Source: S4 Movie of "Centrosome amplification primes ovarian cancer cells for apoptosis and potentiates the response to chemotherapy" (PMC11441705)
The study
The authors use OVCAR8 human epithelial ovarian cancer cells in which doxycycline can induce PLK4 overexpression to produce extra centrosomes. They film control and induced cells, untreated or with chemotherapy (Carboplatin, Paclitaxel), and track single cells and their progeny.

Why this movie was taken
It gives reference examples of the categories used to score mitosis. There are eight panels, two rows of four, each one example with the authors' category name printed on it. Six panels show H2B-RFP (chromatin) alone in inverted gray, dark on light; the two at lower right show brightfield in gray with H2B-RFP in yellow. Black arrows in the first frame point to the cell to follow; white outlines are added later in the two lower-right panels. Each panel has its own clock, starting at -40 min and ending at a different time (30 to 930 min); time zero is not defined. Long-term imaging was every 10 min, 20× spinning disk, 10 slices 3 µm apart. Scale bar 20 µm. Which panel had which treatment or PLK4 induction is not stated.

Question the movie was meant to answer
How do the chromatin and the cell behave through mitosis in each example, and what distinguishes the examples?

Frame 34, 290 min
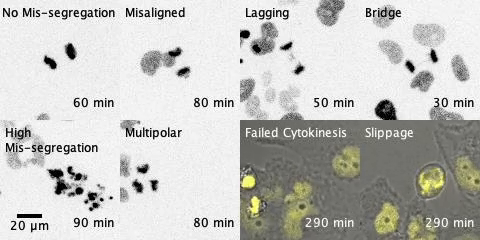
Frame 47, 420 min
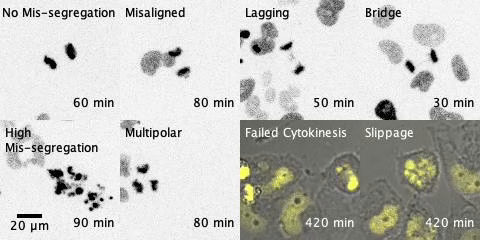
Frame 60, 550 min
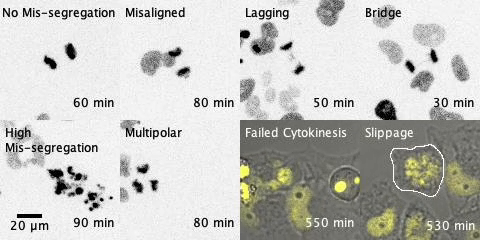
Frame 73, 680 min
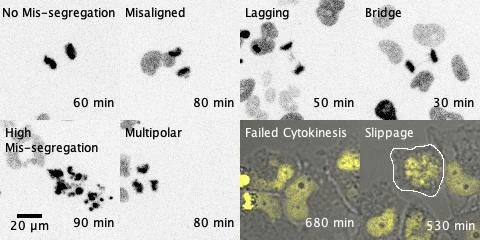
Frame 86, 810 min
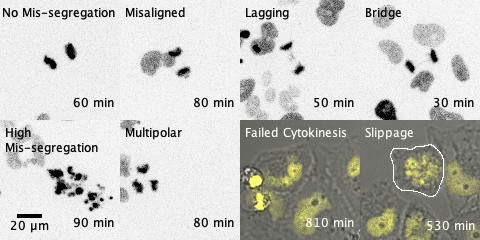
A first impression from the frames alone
Bystander arrests in mitosis with its chromatin in one large and one small smooth globule, then returns to interphase without a visible plate. Seen: the cell rounds between 380 and 410 min. Its chromatin gathers into a large and a small dense, smooth-edged globule by about 480-550 min. These come together at one side around 590-610 min, and the cell flattens with a broader, paler nucleus by 660-690 min. Established: slippage usually leaves scattered micronuclei, as in the adjacent slippage example, and smooth dense globules usually suggest pyknosis. Inference: this may be a second form of mitotic exit, with clumped chromosomes (for example around a monopolar or collapsed spindle) giving one or few nuclei. It could be scored as death or missed. The two unequal globules might be most chromosomes plus a polar group, later reunited. The cell is partly cut by the panel edge.

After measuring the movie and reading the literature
Clumped chromosomes, four-hour arrest, then return to interphase
One unmarked cancer cell stayed rounded for about four hours with most of its chromosomes packed in an off-centre clump, then flattened again with one visible large nucleus and a faint speck instead of visibly dividing or dying, which is most simply an ordinary disturbed mitosis ending in slippage or failed division.

What could not be tested comes first: there is no spindle, centromere or envelope marker, the image is cropped, and the treatment is unknown. The report rests on one cell.

That cell, at the right edge of the Failed Cytokinesis panel and not the arrowed one, enters mitosis at about 390 min. Its chromatin condenses as a lopsided crescent. By 440 min most of it is one compact mass against the cortex, with several specks strung across the cell. From about 490 the specks look like a single smaller body. The bodies join at 590-610, the chromatin enlarges and dims from 620, and the cell spreads flat. The nucleus is followed without pyknosis until it slides out of the panel at about 850-860 min. The first reader was right that the cell is arrested for about 230 min and returns to interphase alive.

Parts of the description need trimming. The smooth edges mean little: much of the mass is display-saturated and colour appears stored in 2x2 blocks. 'No visible plate' is weak. Until 570 min the mass is compact, but at 590-610 the joined mass is nearly as elongated as the arrowed cell's chromatin before division.

A missed feature is that at 590-600 the cell lengthens and a faint focus appears opposite the main mass, persisting as a dim speck in the respread cell. This suggests failed or very lopsided segregation, or slippage leaving a micronucleus. Against a confident reading, weak signal was already there at 550-560 and the main chromatin signal dips at 600, so a brief plate and a second daughter out of view are not excluded, although almost the whole outline appears inside the panel.

The paper supplies an ordinary background. Treated cells show mitosis lengths with long tails. S2H follows one cell whose spindle collapses and recovers over more than ten hours, though it finally divides in two. The bystander probably belongs to this spectrum. None of the four other movies gave a repeat; of six candidates followed in detail, three long arrests in S5 ended in irregular or several nuclei. The screen was coarse.

A more interesting rival is centromere fragmentation after mitosis with damaged or under-replicated DNA, where centromere pieces lie away from bulk chromatin. The geometry at 440-470 min fits; nothing else tests it.

In sum, one cell shows mitotic exit without death up to 850 min. A distinct second form of exit is not shown. The modest practical point is that the paper's single slippage example has scattered nuclei, whereas this one cell exits with one visible large nucleus.

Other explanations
1. A bipolar or lopsided division whose second daughter left the panel or focus: about 20%. For: the panel cuts the cell in many frames; elongated mass at 590-610, lengthening and signal dip at 600. Against: by eye almost the whole outline is inside the panel at 600, no second body is seen leaving, and the opposite focus stays in the respread cell's area.
2. Mitosis with under-replicated DNA and fragmented centromeres: about 12%, as a mechanism inside the general account. For: bulk chromatin at the cortex with a line of specks near the cell centre at 440-470 min, long arrest, acentric chromosomes in the paper's carboplatin anaphases (S2D-E). Against: no centromere marker, treatment unknown, specks could be polar chromosomes.
3. Pyknosis or death: under 5% up to 850 min. For: dense round bodies. Against: no blebbing as in S1 deaths; chromatin decondenses as the cell spreads. Later death is untested.
4. A different cell respreads: about 2%. Against: small displacements between consecutive frames.
5. Display artefact: the smoothness is largely one. The sequence itself is not.

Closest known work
Nearest opened: PMC11441705 (source; S2H row 3 seen): same cell line background, long arrest, misalignment, spindle collapse to a compact ball. Differs: that cell ends as two and tubulin is seen. What is left as new is 1 cell that returns to interphase in view with one large nucleus plus a speck after a clumped arrest.
PMC5650293 (opened, selected passages): Wee1 inhibition gives centromeres clustered away from the main chromosome mass, prolonged mitosis, and micronuclei in survivors. Similar geometry, but shown in HeLa with centromere markers, not as reunion into one nucleus.
PMC9101661 (review, opened, selected passages): unaligned polar chromosomes can join a main nucleus or form micronuclei; no lopsided exit of a whole cell in the passages read.
PMC6274067, PMC6450912, PMC7893169 (not opened, abstract openings only): mitotic exit without proper division after spindle poisons; this chromatin geometry is not given there.
PMC10307639 (not opened): acentric fragments cluster in mitosis and go to one daughter; a lead for the small cluster only.

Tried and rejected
Globule smoothness as evidence for chromatin fusion: rejected, saturation and colour subsampling. Total H2B conservation: rejected, saturation and panel cut. Locating the uncropped field in S2, S3 or S5: first attempt without matched scale or control, then with both; no match. Z-scores for the faint focus: rejected, background variance is zero after compression. Chromosome-clustering literature (Ki-67, rRNA): a lead only, nothing in the movie tests it.

